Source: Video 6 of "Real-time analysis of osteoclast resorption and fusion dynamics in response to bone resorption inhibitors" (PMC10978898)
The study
The authors film human osteoclasts, grown from blood CD14+ monocytes of donors, as they resorb slices of bovine cortical bone, with or without inhibitors of the collagen-degrading protease cathepsin K (T06 or odanacatib).

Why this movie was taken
It follows resorbing osteoclasts that come into contact and fuse. It appears to be a series of single-view clips with on-screen titles: cells making trenches (elongated cavities), pits (round cavities) turning into trenches, and multiple pits; the middle clip is inferred from the legend. Green is F-actin in living cells (SiR-actin), including the actin ring of resorbing cells; red is rhodamine-labelled collagen of the bone surface; black is where that label has been removed; yellow or orange is overlap. Arrows were added by the authors. Confocal, 10x objective; recordings lasted up to 72 h with a frame every 7 or about 21 min. Treatment, interval and scale of each clip are not stated.

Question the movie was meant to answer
How do the osteoclasts move, contact each other and change the bone surface before, during and after fusion?

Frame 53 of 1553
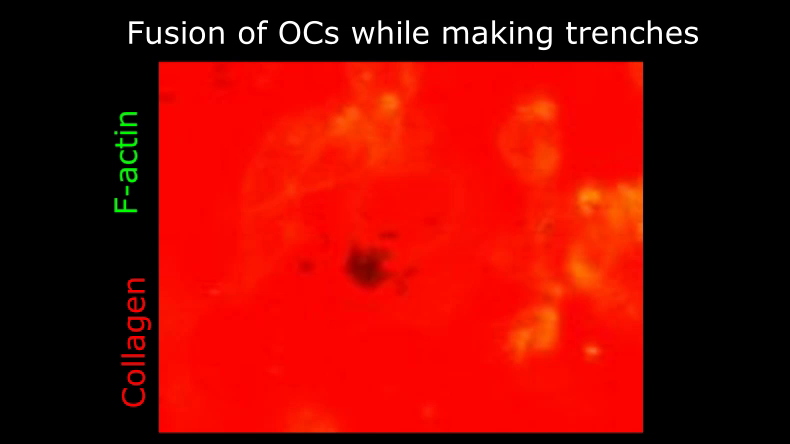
Osteoclasts are multinucleated cells built by fusion of monocyte-lineage precursors, here from human blood, and they are set on cortical bone to dissolve and digest it. A resorbing osteoclast packs podosomes into an actin ring that seals its membrane to the bone; inside, the ruffled border secretes acid to dissolve mineral and cathepsin K to cut the exposed collagen. In other work, a ring that stays in place digs a round pit, whereas one that advances while resorbing carves a trench [PMC5482982]. Fusion adds nuclei, membrane and secretory machinery, and the movie's title card claims that it raises resorption speed, so this clip asks whether trench-making cells keep, or step up, their resorption as they merge.

For now the cells appear to be attached but mostly not yet excavating. The collagen label is nearly continuous, and SiR-actin marks diffuse patches and a faint, broad cell outline with fine strands rather than a clear, closed ring. Several actin-rich patches lie close together, probably neighbouring osteoclasts or parts of one spread cell; their borders are too indistinct to tell, and no fusion can be claimed. One small area with satellite spots looks unlabelled but has no obvious actin ring, so it could be early erosion, a pre-existing gap, or something lying above the bone and hiding the label.

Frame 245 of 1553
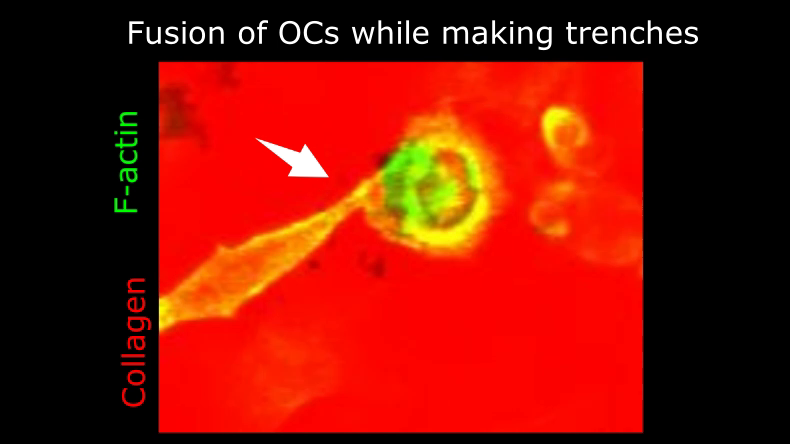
One osteoclast has switched into resorption. Its F-actin has condensed from a faint outline into a closed ring, and collagen label was first lost in a band just inside that ring while the centre stayed labelled, so digestion probably began near the seal. The ring then crept away from its first cavity. Its leading side overlies labelled bone, while its trailing side shows SiR-actin over cleared bone, with a sliver of exposed cavity behind it. This looks like the start of a trench.

A second, elongated cell with no visible ring migrated in behind a broad lamella, spread against the resorber's trailing side, then narrowed to a thin process that still joins it. The resorber kept its ring throughout, and actin now also crosses the cavity, but the cleared area grew only slowly during this contact. The authors mark the contact as a fusion, yet two distinct bodies remain, so the bridge could still be adhesion or an early fusion pore.

The large dark area seen at the start shifted and vanished almost at once, leaving only its small satellite spots, so it was probably something above the bone that hid the label. Early on, a smaller elongated cell beside the resorber rounded up, broke into actin-rich fragments and disappeared, as a dying cell would; it took no part in the contact.

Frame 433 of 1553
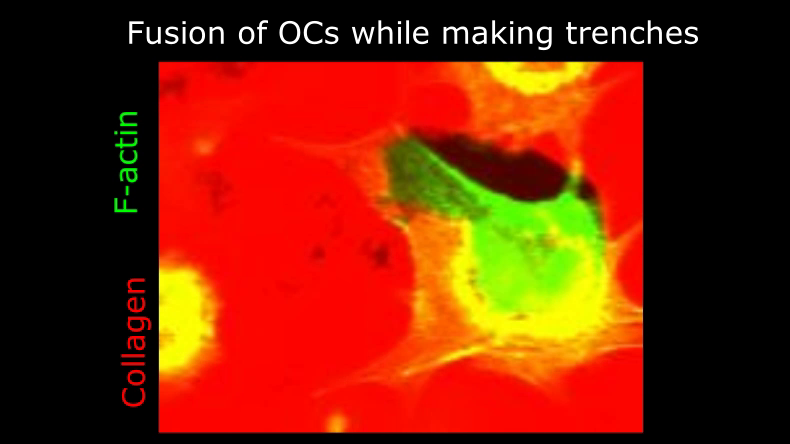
The two osteoclasts have probably fused. The elongated partner drew up its body into a compact, actin-rich knob against the resorber's trailing side, and soon no separate cell remained; the authors' arrow ends there too. The resorber grew broader afterwards, as added membrane and cytoplasm would predict, although no marker here shows membrane or contents mixing.

Resorption then sped up compared with the contact period, and the cleared area is now roughly five times larger. The collagen island inside the ring was cleared, and the ring opened into a thick F-actin crescent at the leading edge, over still-labelled bone, with a widening cleared cavity behind it. That is trench formation: the front seals and digests fresh bone as the cell advances. The crescent then swung round, bending the trench away from its first heading, so fusion did not stop excavation, but direction was not fixed.

The rear of the cell thinned into actin strands that parted, baring cleared bone. A second broad cell swept past this tail and briefly put an actin-rich edge into the bared end of the cavity. It then moved on to the far side and left the cavity empty, so this contact shows no fusion; it is probably the osteoclast now lying across the trench. Another actin-rich osteoclast has moved in nearby.

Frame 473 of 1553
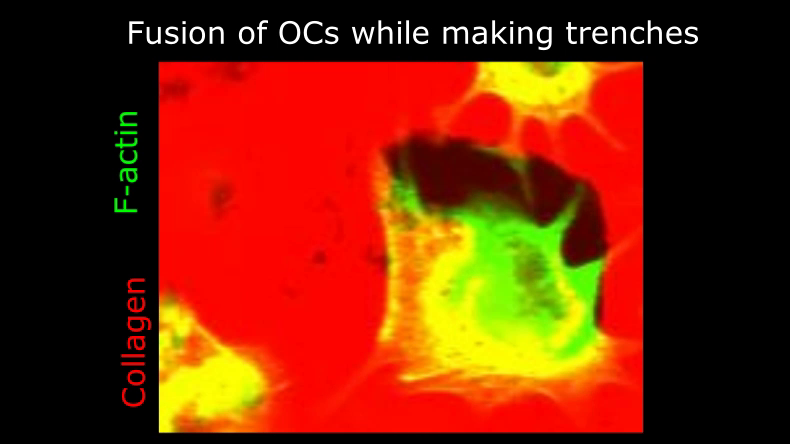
The osteoclast is extending its trench by pairing digestion at the front with release at the rear. Its thick F-actin crescent pushed farther over labelled collagen, broadening toward the side covered by a wide lamella, while its trailing margin peeled off the excavated floor and bared more cleared bone. The sheet over the old cavity shrank step by step, and thin actin strands still span the gap, probably retraction fibres where adhesions released last. The opposite flank now lies partly over cleared bone, next to a strip of still-labelled collagen, so digestion there was uneven.

An actin-poor area opened behind the crescent and persisted. It could be a patch of thinner cortex or displaced by nuclei or vesicles; neither is marked.

The neighbour across the trench withdrew its broad lamella into slender processes but kept its own actin ring, so this contact has not led to fusion. Another osteoclast, farther off, changed from a compact ringed form to a spread shape as it moved.

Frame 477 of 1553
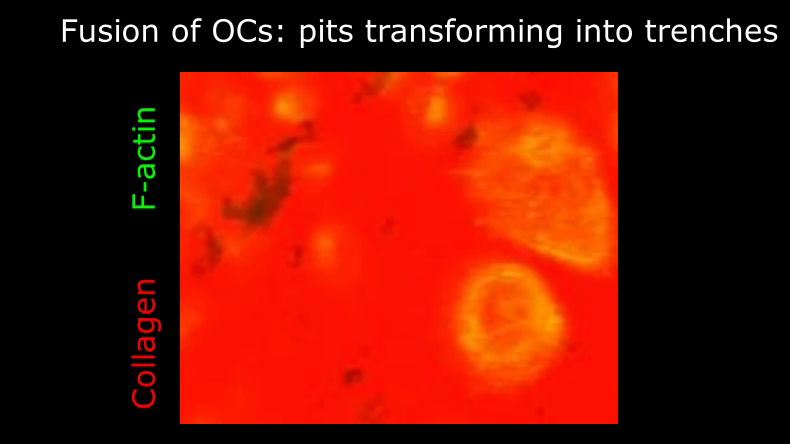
A new recording begins here, with different osteoclasts, so nothing in it continues the previous trench; that cell was last seen still holding its crescent against the front, with no second fusion.

Two large osteoclasts now sit side by side in different states. One is compact and has already organised F-actin into a closed, rounded ring, as a cell preparing to seal itself to bone would. Collagen label persists inside, so digestion has not yet visibly removed the surface, and the ring may precede excavation. The other is broadly spread, with a diffuse actin patch and an actin-rich margin but no clear ring, which suggests a migrating or not yet resorbing cell. A narrow gap separates their bodies, so they are not fused.

Small actin-positive spots nearby may be mononucleated precursors, though no nuclear marker confirms this. The irregular dark patches lack rings; they could be pre-existing surface gaps or material lying over the bone. The title predicts a pit that later elongates into a trench; neither exists yet.

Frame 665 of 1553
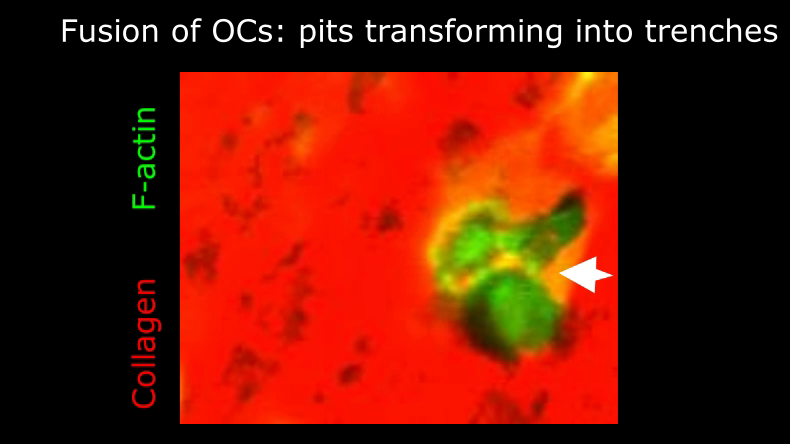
Both osteoclasts began resorbing before they met, and they are now probably fusing. The spread cell, which I had placed as migrating or not yet resorbing, condensed a small actin ring on the side facing its neighbour, cleared collagen there, then moved its ring onto fresh bone. It left an elongated cavity, so its trench-like excavation began before contact. The compact cell stayed in place and cleared collagen patchily within its ring, making a round pit.

F-actin then built up along the facing margins. The intervening gap closed, and actin spread into the pit. The pit-former's ring faded and disappeared while the partner's ring persisted, and the pit's outer rim was left bare. This fits a merged cell dismantling one sealing zone and gathering around the other, though adhesion plus retraction remains possible without membrane or contents markers. A thin, actin-covered ridge of labelled bone still lies between the ring and the pit, and the authors' arrow still marks the contact as a fusion in progress. The pit itself has not elongated into a trench.

Scattered dark patches elsewhere shift and partly regain label, which weakens my reading of them as fixed surface gaps.

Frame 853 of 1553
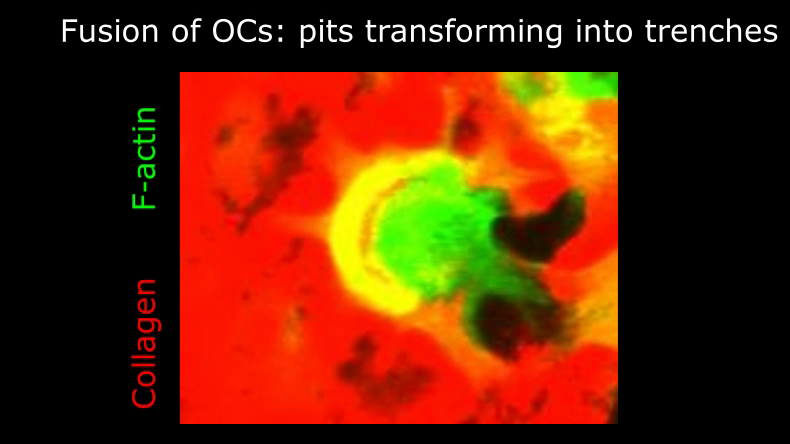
The merged osteoclast has turned pit-making into trench-making by advancing one sealing zone onto fresh bone and abandoning both old cavities. The ring first thickened and widened while an actin-covered ridge of labelled bone still lay between it and the pit, and for that time the cleared area hardly grew. The authors' arrow ended during this stage, so they place the end of fusion there. The ridge then lost its label, and the ring opened on this side into a broad F-actin crescent over labelled collagen, its front moving away from both cavities, as clearing resumed. Loss of the ridge shows that the bone between the excavations was digested; it does not date membrane merger, which remains unmarked.

Just inside the crescent lies an actin-poor, still-labelled strip, probably newly enclosed bone being digested; behind it, the actin-rich body covers largely cleared floor. The rear peeled out of both cavities, briefly leaving actin strands like retraction fibres, and a tail still reaches the pit. The trench therefore grows from the joined excavations, not by the pit enlarging alone.

Another osteoclast's process briefly approached the pit and withdrew, without evident fusion.

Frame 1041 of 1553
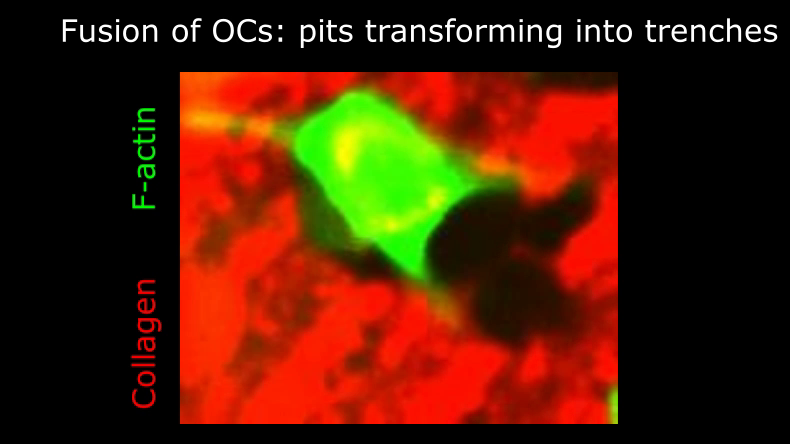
The fused osteoclast has turned its advance into a completed stretch of trench and is now probably dismantling or reorganising its sealing zone. The F-actin crescent first thickened and flattened against fresh bone while the rear peeled away. Between the concave trailing edges, a single actin strand bridged the cavities, then thinned and vanished, consistent with a last adhesion letting go. The bared floor now links the two old cavities.

Collagen beneath the broad front was then lost over a short part of this interval, while surrounding bone stayed labelled. The cell afterwards narrowed and swung its long axis, exposing cleared floor along one flank, which supports real digestion there. F-actin now fills the cell without a distinct leading crescent, and a slender process reaches over labelled bone ahead, so it may be pausing or repolarising.

Arcs of collagen label have appeared inside the cell. The one toward the rear brightened over floor that had already lost its label, and that floor was dark again once the cell had moved off. This label therefore most probably travels with the cell, as collagen taken up at the ruffled border and carried rearward would, rather than being bone left undigested. Late mottling across the whole field may be an imaging change.

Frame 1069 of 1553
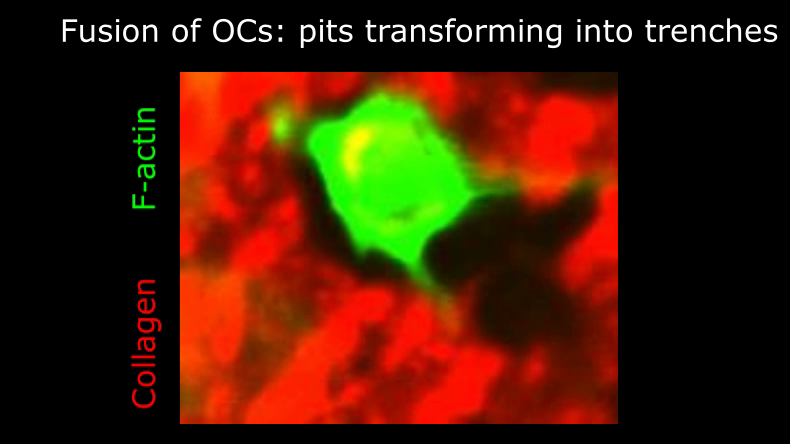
The fused osteoclast is pausing and contracting rather than lengthening its trench. Its body shortens and becomes more compact, no leading F-actin crescent reforms, and the front gains no new bone. Early on, a thin actin haze along one flank withdraws, as a residual lamella would, leaving clean excavated floor there; this strengthens the case that collagen beneath the former broad front was really removed. The rear keeps its pointed attachments beside the joined cavities, so the cell is still anchored but not obviously moving.

The slender process ahead did not guide a new advance. It was lost quickly, leaving a compact actin-rich spot joined to the cell by a faint haze, which later moved slightly closer and dimmed. It could be a retracting tip, a shed fragment or a small neighbouring cell; no membrane marker decides.

The arcs of cell-borne collagen label largely persist, the one nearer the cavities fading at the end. In other work, collagen label gathered at the rear of trench-making osteoclasts, shortly before they stopped, when chloroquine disturbed their lysosomes, but not in untreated ones [PMC7460581]. Slow clearance of swallowed collagen could thus be linked to this pause, but nothing here tests it.

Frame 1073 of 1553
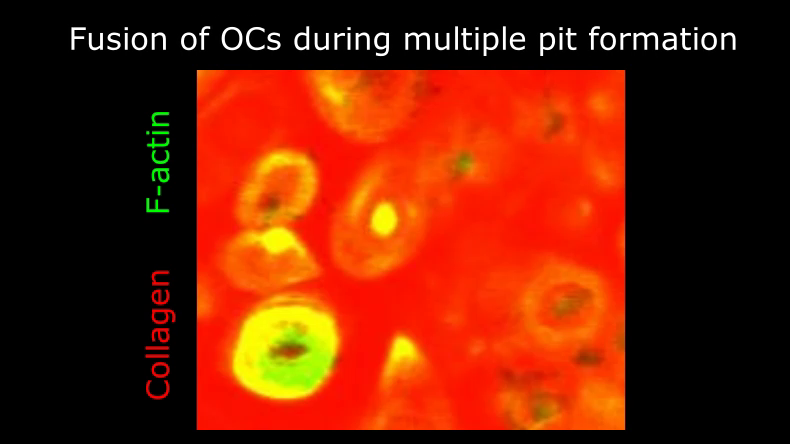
A new recording starts here with different osteoclasts, so the previous fused cell's fate stays open: it was last seen compact and not advancing.

This bone carries many osteoclasts at different stages. The most actin-rich one has built a broad, rounded F-actin band over still-labelled collagen. Just inside it, collagen label is reduced on one side beneath strong actin, and a small central spot is darker, so it has probably begun a pit. Its neighbours show only fainter oval rims, either weak actin rings or cell edges. One holds a compact actin focus, perhaps a podosome cluster or a small ring forming, and two are wedge-shaped with actin-rich ends, more like polarised cells. A paler ring elsewhere surrounds a dim patch that could be early erosion.

Three cells lie almost in contact, candidates for fusion, but their outlines remain separate. In other work, stationary rings make pits, and cathepsin K inhibition favours pits over trenches; treatment here is unstated.

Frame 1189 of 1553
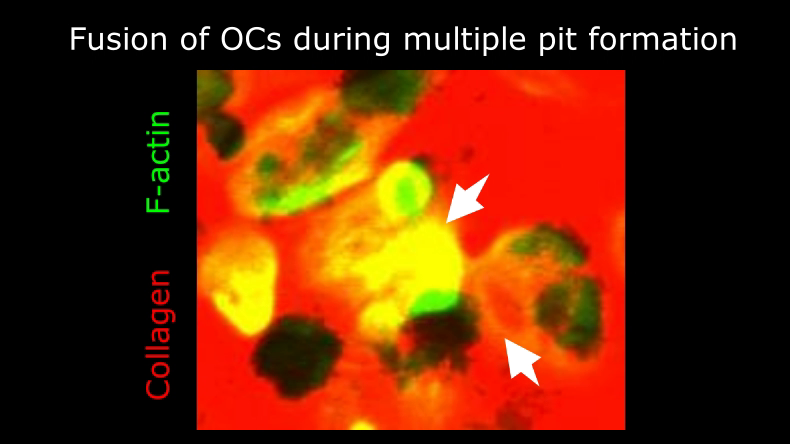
The osteoclasts are resorbing in separate bouts: each seals over one spot, digests it, then moves off and starts again, leaving round pits rather than a trench. The strongly ringed cell cleared collagen inside its ring, then its body apparently shifted sideways onto labelled bone, trailing an actin-rich tail in the pit. It may have merged with the spread wedge-shaped cell there, but that step is unresolved. It released the tail, opened a second cavity, and has now spread out of that one too, with F-actin still on its rim. Labelled bone remains between the two pits, so excavation was interrupted during the move.

This central cell now meets two resorbers at once. Its lamella spread up against the small round resorber, whose own ring is still distinct. On the other side, the paler-ringed osteoclast, which did erode its dim patch and then formed a small ring where a second pit now lies, reaches it through a tapered process. The authors' two arrows flank these contacts; both are probably preludes to fusion, but the bodies remain separate.

Contact alone is not enough: the wedge-shaped neighbour touched the small round resorber, separated, probably visited the first pit and left.

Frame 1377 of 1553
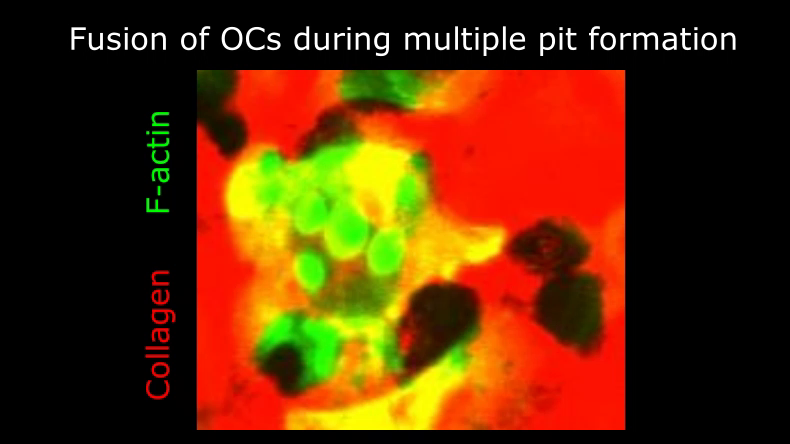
The central osteoclast has very probably fused with both cells it was touching. The small ringed resorber lost its separate outline first, leaving an actin-covered cleared patch within the shared body. The tapered partner's actin then became continuous with it and was drawn in, leaving two bare pits. The merged cell grew broader, kept a blunt process toward those pits, and extended actin over a formerly empty pit, though no marker shows content mixing.

The merged cell then pooled F-actin into one large ring and began a new round pit. Collagen signal fell first on one side, opposite the thickest actin, then across most of the interior. That large ring broke up. One, then two, then at least four compact, actin-rich bodies appeared along and within the pit. Each body is poor in collagen label, but the dark spot moves with the body and label returns where it has left, so these spots are not small pits in the bone. The bodies are probably podosome clusters or compartments inside the cell, displacing collagen label that the cell itself carries, rather than separate sealing zones.

The elongated neighbour pressed against the merged cell, then withdrew, leaving old small pits that the merged cell now covers, so its fusion is unproven.

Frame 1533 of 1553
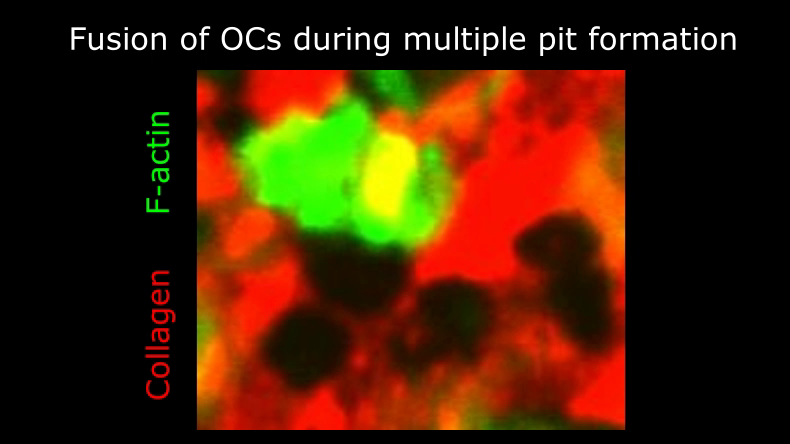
The merged osteoclast has left its large excavation and is moving about beside it. Its compact actin bodies blurred into a broad actin mass as the cell pulled back, baring a single smooth cavity without distinct small pits. The bared floor is much darker than it looked beneath the cell, so much of the collagen label seen there had probably been carried in the cell, and the floor was digested more fully than it seemed.

After withdrawing a last actin-rich foot from one pit, the cell slid sideways onto labelled bone and rounded up with an actin-rich rim. It then spread back over cleared floor it had just left. F-actin now flanks a strip of collagen label that has stayed bright throughout this recording, so it is most probably undigested bone between the large cavity and the small resorber's old patch. The wider label-poor flank may be fresh digestion, but the late blur and mottling make that uncertain.

A process from the merged cell reached an actin-rich body at the distant paired pits, then withdrew. That body was seen there again afterwards and later disappeared, so this contact gives no evidence of lasting fusion.

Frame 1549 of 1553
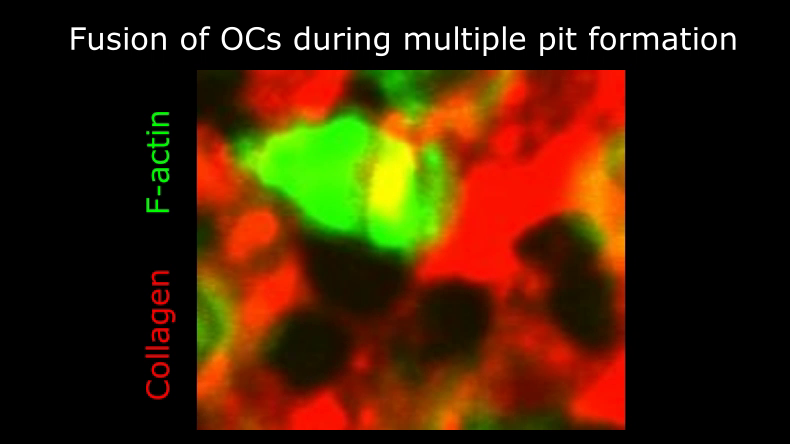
The merged osteoclast is probing and reshaping its body rather than starting another pit. From a blunt lobe it briefly sent a broad, actin-rich process over labelled bone, on the side away from the bared cavity. It withdrew the process within a few frames, without visibly clearing collagen there. The lobed margin toward the cavity then smoothed, and the far end of the cell narrowed to a point, suggesting that protrusion and contraction are shifting its polarity. No new actin ring has closed, so sealing at a fresh site is not evident.

The strip of collagen label within the cell stays in place while the actin around it changes, which favours undigested bone between cavities over drifting internalised collagen. It narrows slightly beside an actin-poor slit, perhaps through slow digestion at its edge, but blur could do the same. The older round pits stay bare.

Another cell with a curved actin rim has entered nearby, and faint actin borders the paired pits; neither touches the merged cell.

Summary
Osteoclasts resorb bone by sealing to it with an F-actin ring and removing the enclosed matrix. A moving ring makes a trench; a stationary one makes a pit. Sampling intervals are unstated and playback slows around the arrows, so frame numbers give order, not a steady clock.

In the first clip (53–473), a ring formed and began eroding by 245. A ringless partner touched its rear and had probably merged with it by 433; the ring became a crescent that kept excavating as it turned.

In the second (477–1069), two cells each resorbed. By 665 they had joined and the pit-former's ring had faded; the authors' arrow ends near 763. The remaining ring opened into a crescent by 853, advanced, lost its front by 1041 and was compact by 1069.

In the third (1073–1549), cells dug separate pits. A central cell touching two resorbers at 1189 had very probably fused with both by 1377. The merged cell made another large pit, left it by 1533, and was reshaping without a new ring at 1549.

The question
The movie answers this partly. Before fusion, cells approached by lamellae or tapered processes, and at least one partner was already resorbing (245, 665, 1189). At contact, separate outlines disappeared, but without membrane, contents or nuclear markers, fusion remains an inference. Afterwards, the merged cells kept removing collagen: a turning trench (433–473), a trench extending from joined cavities (853–1041), or another round pit (1377–1533). Contact did not always lead to evident fusion.

The title card claims that fusion raises resorption speed. In the first clip, cleared area grew roughly three to six times faster per distinct image after merger than during contact. In the second, it nearly stalled once the cells had joined (658–766), then resumed at about the rate the two separate cells had together before contact. This is a pause followed by recovery, not clear proof of acceleration. Nor can the movie show that fusion caused a change of mode: trench-like excavation in the second clip preceded contact, about 90% of trenches start as pits in earlier work [PMC7460581], there are no unfused controls here, and treatment is unstated.

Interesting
First, after joining, one actin ring faded while its partner's persisted (665–853). A merged cell may select one sealing zone, perhaps the moving one, and stall while doing so. Confidence is moderate, from one pair. Test: mix precursors carrying different membrane and LifeAct labels, then score which ring survives, and the clearing rate, across many fusions.

Second, compact actin bodies in one large pit (1377) were poor in collagen label, but the dark spots moved with them and a smooth cavity was left (1533). They are probably mobile podosome clusters or internal compartments, not small sealing zones. Confidence is moderate that they dug no pits, low for their identity. Test: high-resolution z-stacks with vinculin, V-ATPase and nuclear markers.

Third, collagen label inside the cells had two origins. An arc brightened over floor already cleared, then left with the cell as it moved and later stopped (1041–1069), so it is probably swallowed collagen. A strip in the third clip stayed bright from start to end (1073–1549), so it is probably undigested bone. Confidence is moderate for the arc, high for the strip. Test: z-resolved imaging with a lysosome marker, then removal of cells and re-imaging of the bone.

